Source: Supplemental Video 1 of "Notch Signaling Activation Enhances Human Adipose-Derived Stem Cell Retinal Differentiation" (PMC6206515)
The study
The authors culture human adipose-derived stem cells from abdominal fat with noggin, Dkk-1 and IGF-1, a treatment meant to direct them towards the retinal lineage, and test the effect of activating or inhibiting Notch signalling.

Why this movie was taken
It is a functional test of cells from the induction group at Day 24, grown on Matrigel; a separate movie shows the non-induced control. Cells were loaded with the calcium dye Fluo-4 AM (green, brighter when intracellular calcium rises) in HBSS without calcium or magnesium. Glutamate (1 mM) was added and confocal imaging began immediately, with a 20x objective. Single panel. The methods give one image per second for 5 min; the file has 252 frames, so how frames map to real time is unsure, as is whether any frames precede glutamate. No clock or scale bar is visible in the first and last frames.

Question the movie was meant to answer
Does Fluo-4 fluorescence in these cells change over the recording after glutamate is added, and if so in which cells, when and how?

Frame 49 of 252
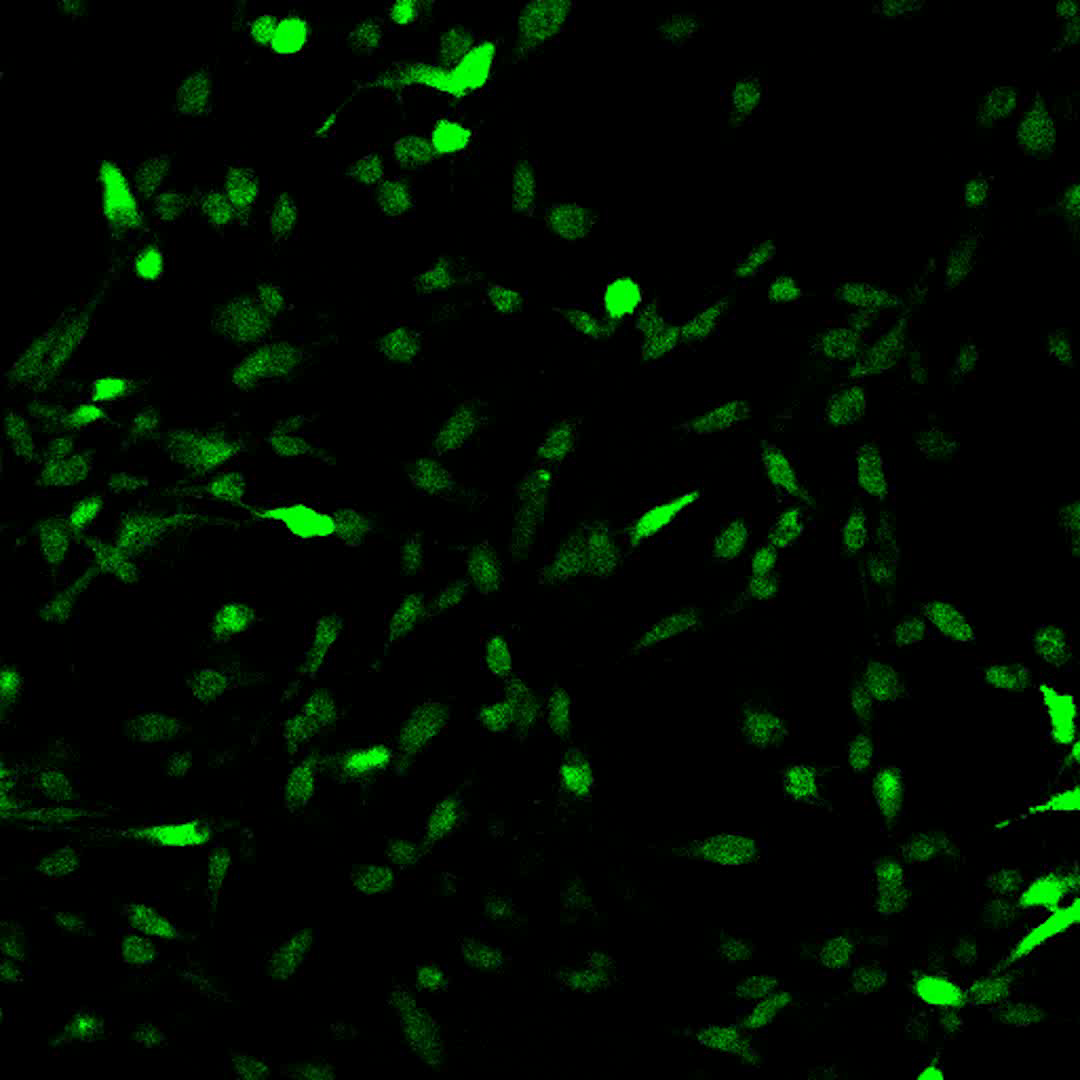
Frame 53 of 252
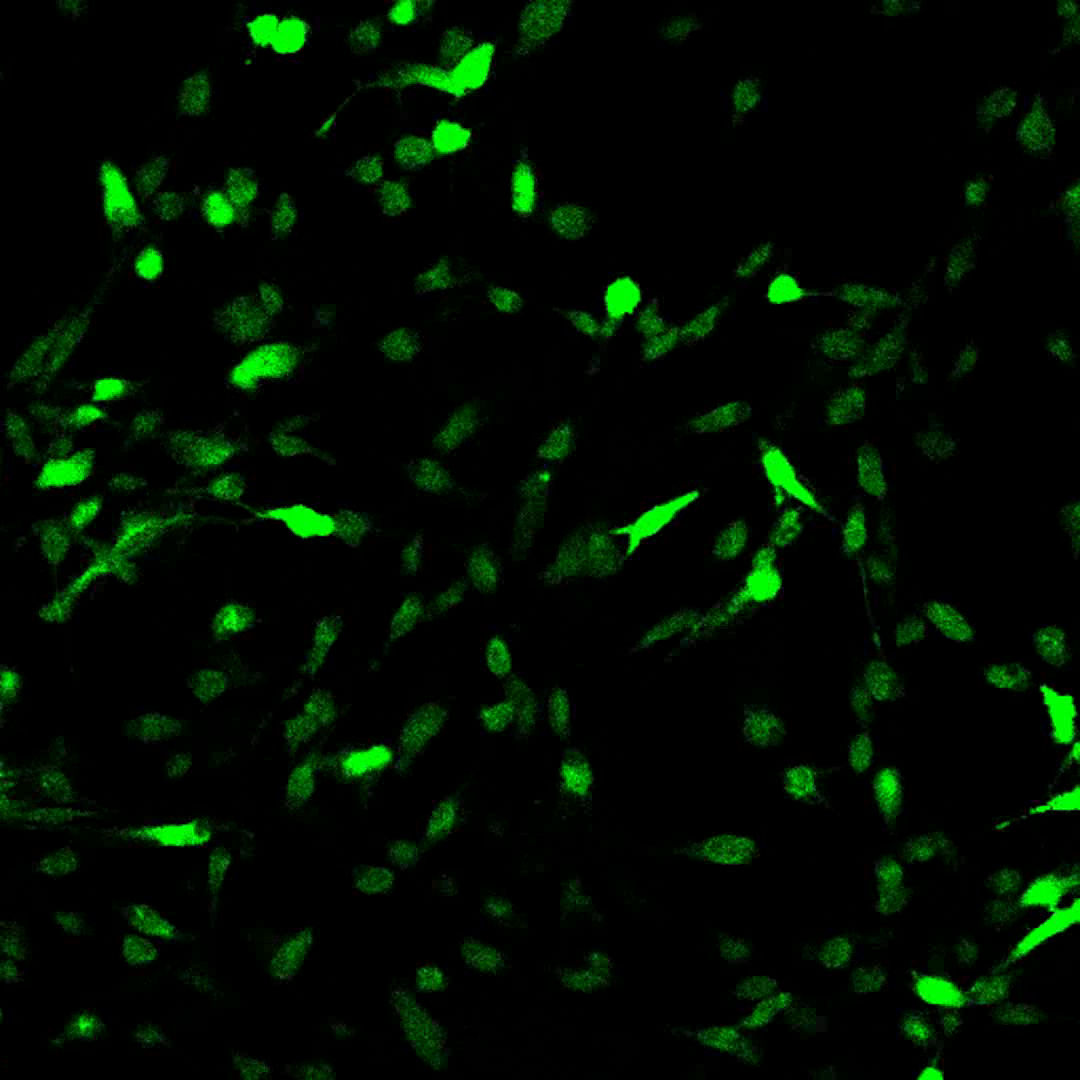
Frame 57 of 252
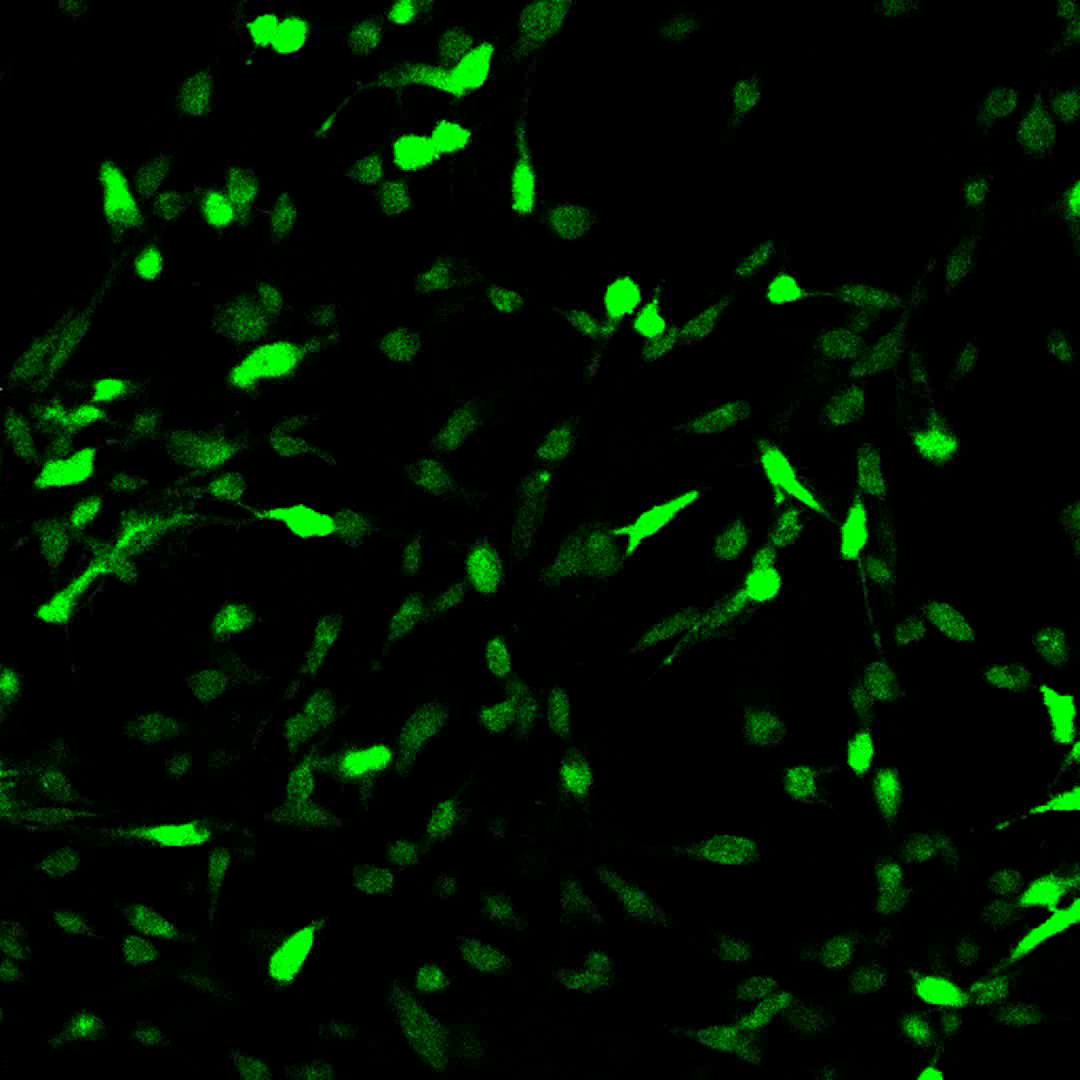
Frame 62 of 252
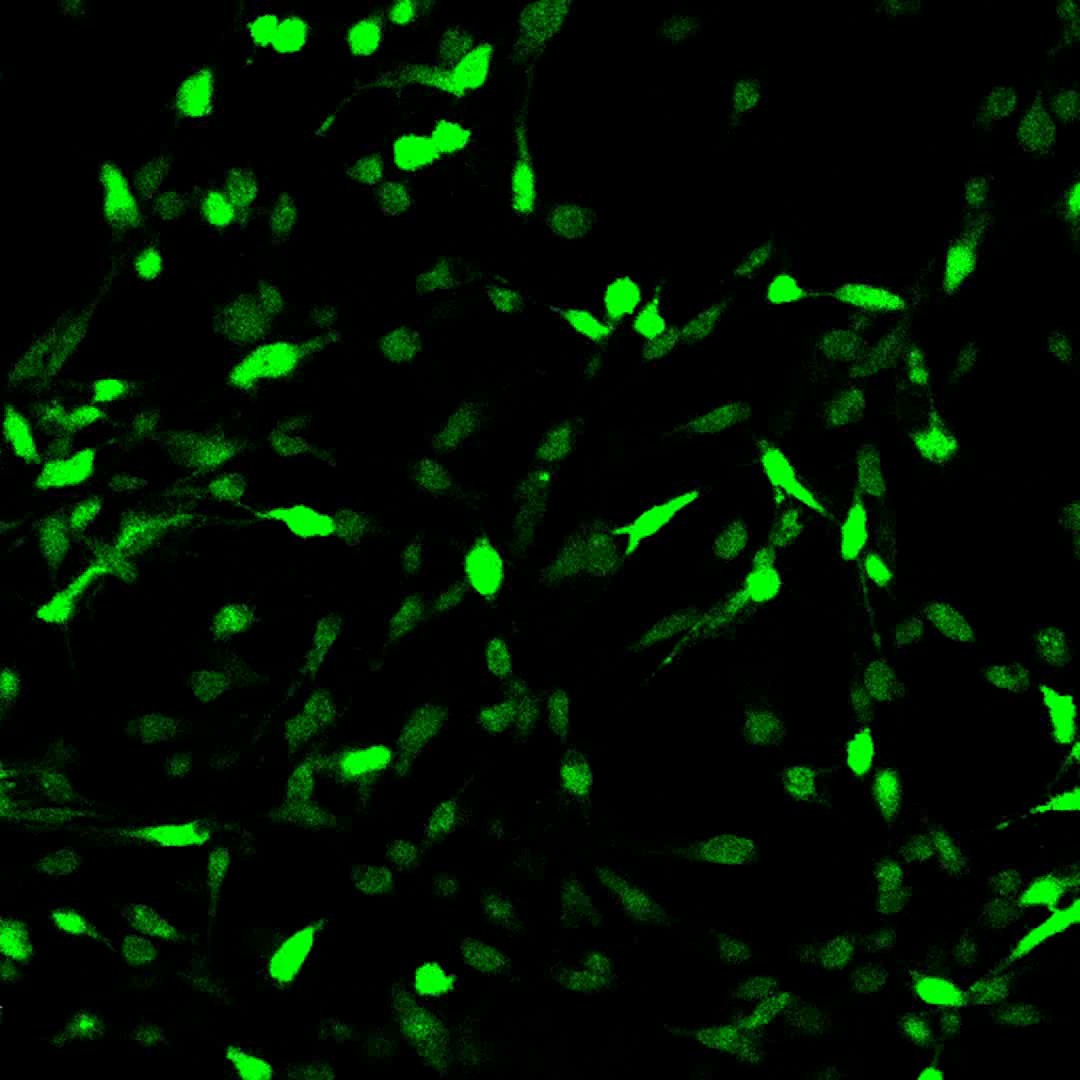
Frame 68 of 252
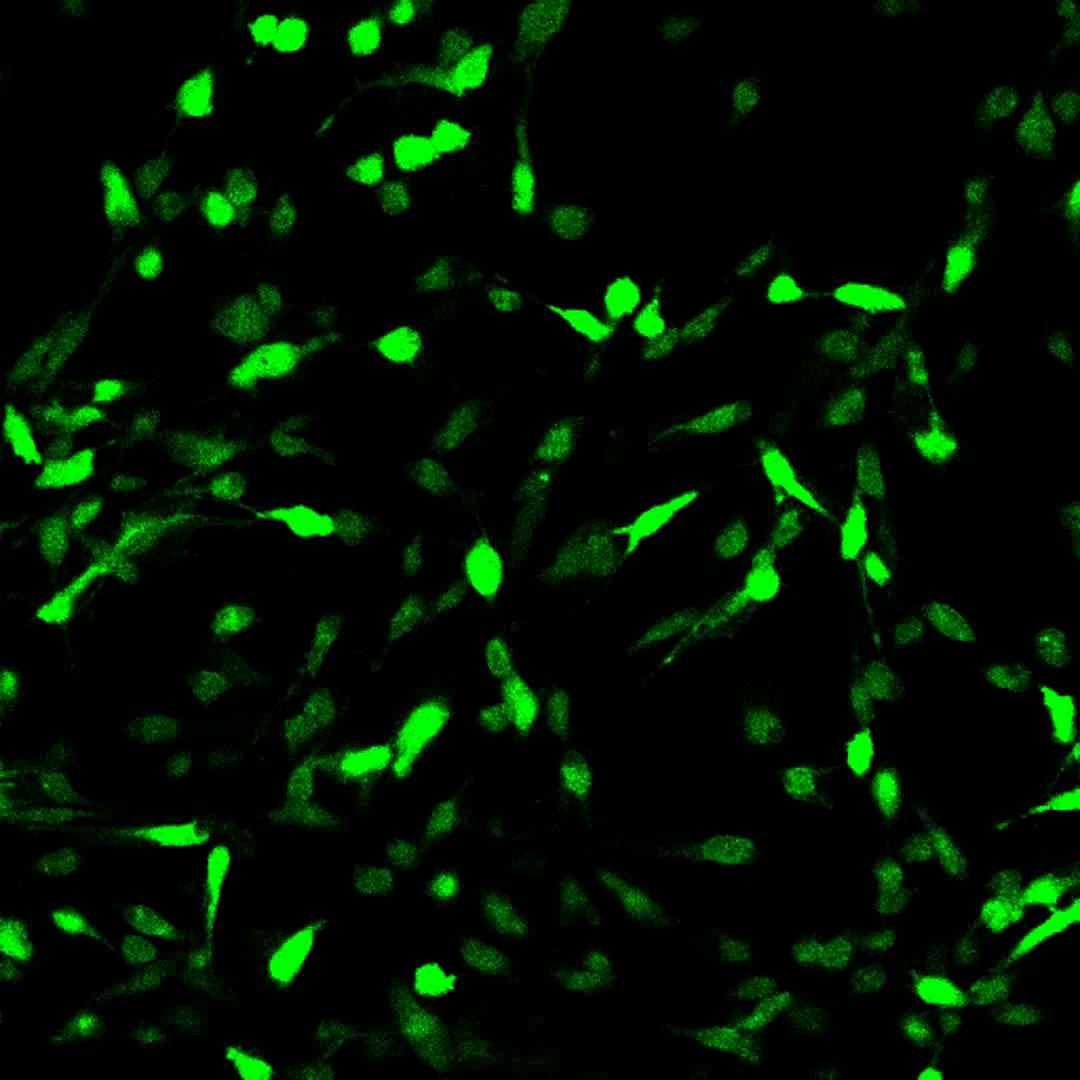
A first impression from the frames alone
Calcium stays high for over a hundred frames although the bath has no added calcium. Seen: the central rounded cell saturates by frame 49, stays mostly saturated to about frame 163, and then declines smoothly to near its neighbours' level by frame 222. Established: with little external calcium, store release is usually brief, because plasma-membrane pumps export calcium that cannot be replaced. Inference: calcium held by Matrigel or residual in the bath, weak extrusion, mitochondrial buffering, or detector saturation hiding an earlier fall could explain the plateau. Its smooth recovery argues against simple membrane rupture.

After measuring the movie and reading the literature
Long calcium signal is real; flatness is unreadable
One round cell of 40 that hit the brightness ceiling stays there for 111 frames, so its calcium signal really is long, but clipping and a changing cell outline hide whether it was flat, and the paper already plots long signals of this kind.

The test that matters most could not settle the question: no unsaturated recording of this cell exists, so the shape of its peak is hidden.

When a cell has little calcium outside, its answer to an agonist is expected to be short, because calcium pumped out cannot be replaced. The first reader saw a round central cell that seemed to hold its calcium for over a hundred frames.

The duration is real. The cell jumps from 128 to 253 between frames 48 and 49, stays at or above 245 for 111 frames, and is back near rest by frame 222. Whatever is hidden above the ceiling, it stayed at more than three times its resting brightness throughout. It is also alone: 1 of 40 strongly saturated cells exceeds 100 frames, the next longest is 61 and the median is 31. The spindles around it do not share its plateau.

The flatness is not readable. All 40 saturated cells peak at 250 to 254, whatever their resting brightness. I first took the dimming of the unclipped rim, 135 to 91 between frames 60 and 124, as proof of a hidden fall. A further check went against that. If the cell outline is allowed to move by about a pixel, a nearly flat core near 290 fits the early profile better (rms 2.5 against 11.0 at frame 60). The rim also exaggerates decline in other cells: after saturation it is at 36% when the core is at 59%. Yet the flat fit needs the edge to jump outward almost 2 px at onset, which could be optical. A flat plateau and a slow hidden decay both remain possible.

The cause is untested. The late fall takes 49 frames, against a median 61 in the 40 cells, so visible clearance is not slow. Return to baseline speaks against rupture. Store release is the simplest inferred source, but no EGTA is mentioned, so residual calcium may contribute. In the control movie, 17 measured regions also show slow transients, 29 to 82 frames above half-peak, but none with such a stay.

The nearest outside result, in ordinary adipose stem cells, is a 31 s decay constant after ATP without external calcium, so decays of tens of seconds are expected. The paper itself plots transients lasting 1 to 2 minutes in Figures 4b and 6a, without discussing their length or the ceiling. What remains new is one outlying cell and a caution: response sizes taken from this movie's saturated cells are lower bounds. Whether the paper's published values share the clipping is inference.

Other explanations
1. A true near-flat plateau slightly above the ceiling (0.45): best profile fit about 290 up to frame 112 and 283 at 147; against: falling rim, but outline motion can explain that.
2. Calcium entry from residual bath or Matrigel calcium (0.3 as contributor): nominally calcium-free HBSS, no EGTA mentioned; some dim cells remain raised to the end. Not testable here.
3. Weak extrusion or mitochondrial buffering (0.15): the late fall is no slower than in other cells, but slow release from mitochondria could still hold a plateau.
4. Dye saturation (0.4 as contributor): paper gives Kd 400 nM; would flatten the top and lengthen the tail. Not tested.
5. Rupture or death (0.03): signal returns to near baseline and the cell stays in place.
6. Frozen or spliced frames: rejected; frame differences never reach zero, and the 12-frame step fits video key-frames.
7. Trigger other than glutamate (open): control cells respond too, and nearest-neighbour onsets differ by 15.2 frames against 21.6 by chance, 0 of 2000 shuffles as low. Bears on trigger, not duration.

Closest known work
Nearest: PMC6206515 (source, opened): same movie and experiment; plots long transients. Left over: one outlying cell and the clipping caution.
PMC6298923 (opened, passages): human adipose MSCs given ATP, ADP or UTP. ATP signals decay with tau 55 s with calcium and 31 s without (EGTA), peak cut by about 80%. Same: cell origin and decay over tens of seconds without outside calcium. Differs: nucleotide, 37 C, EGTA, population fura-2-type ratio, undifferentiated; no plateau near 111 s reported in the passages read.
PMC4637909 (opened, passages): same group, periodontal stem cells, 1 uM glutamate, same calcium-free HBSS and Fluo-4; traces not seen.
PMC4999807 (opened, passages): adipose MSC store release without external calcium after electric pulses.
PMC4337650 (opened, passages): human MSC ER calcium release without external calcium after mechanical force.
PMC10847780 (opened, passages): fluid handling itself can evoke calcium signals in adipose MSCs.
PMC13208236 (opened, passages): 1 mM glutamate on retinal progenitor-like cells, fura-2, another salt solution.

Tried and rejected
My first conclusion, that rim dimming proves a fall hidden under the ceiling, is withdrawn for the central cell: a check fits a nearly flat core with a moving outline better. Rim calibration including early frames underestimated known values in most rings (177-208 for a true 236). The outside ring for this cell had 15 pixels and gave an extreme 0.06; not used. One profile fit failed on empty bins and was rerun. In the control movie, rim minus core differences were inconsistent: ring fractions 0.57 to 1.47 at core 0.69 in 13 regions. Whole-cell means understate saturation, so eroded cores were used. Never-saturated main-movie cells include many that rise and do not fall. Roundness and resting brightness did not predict duration.

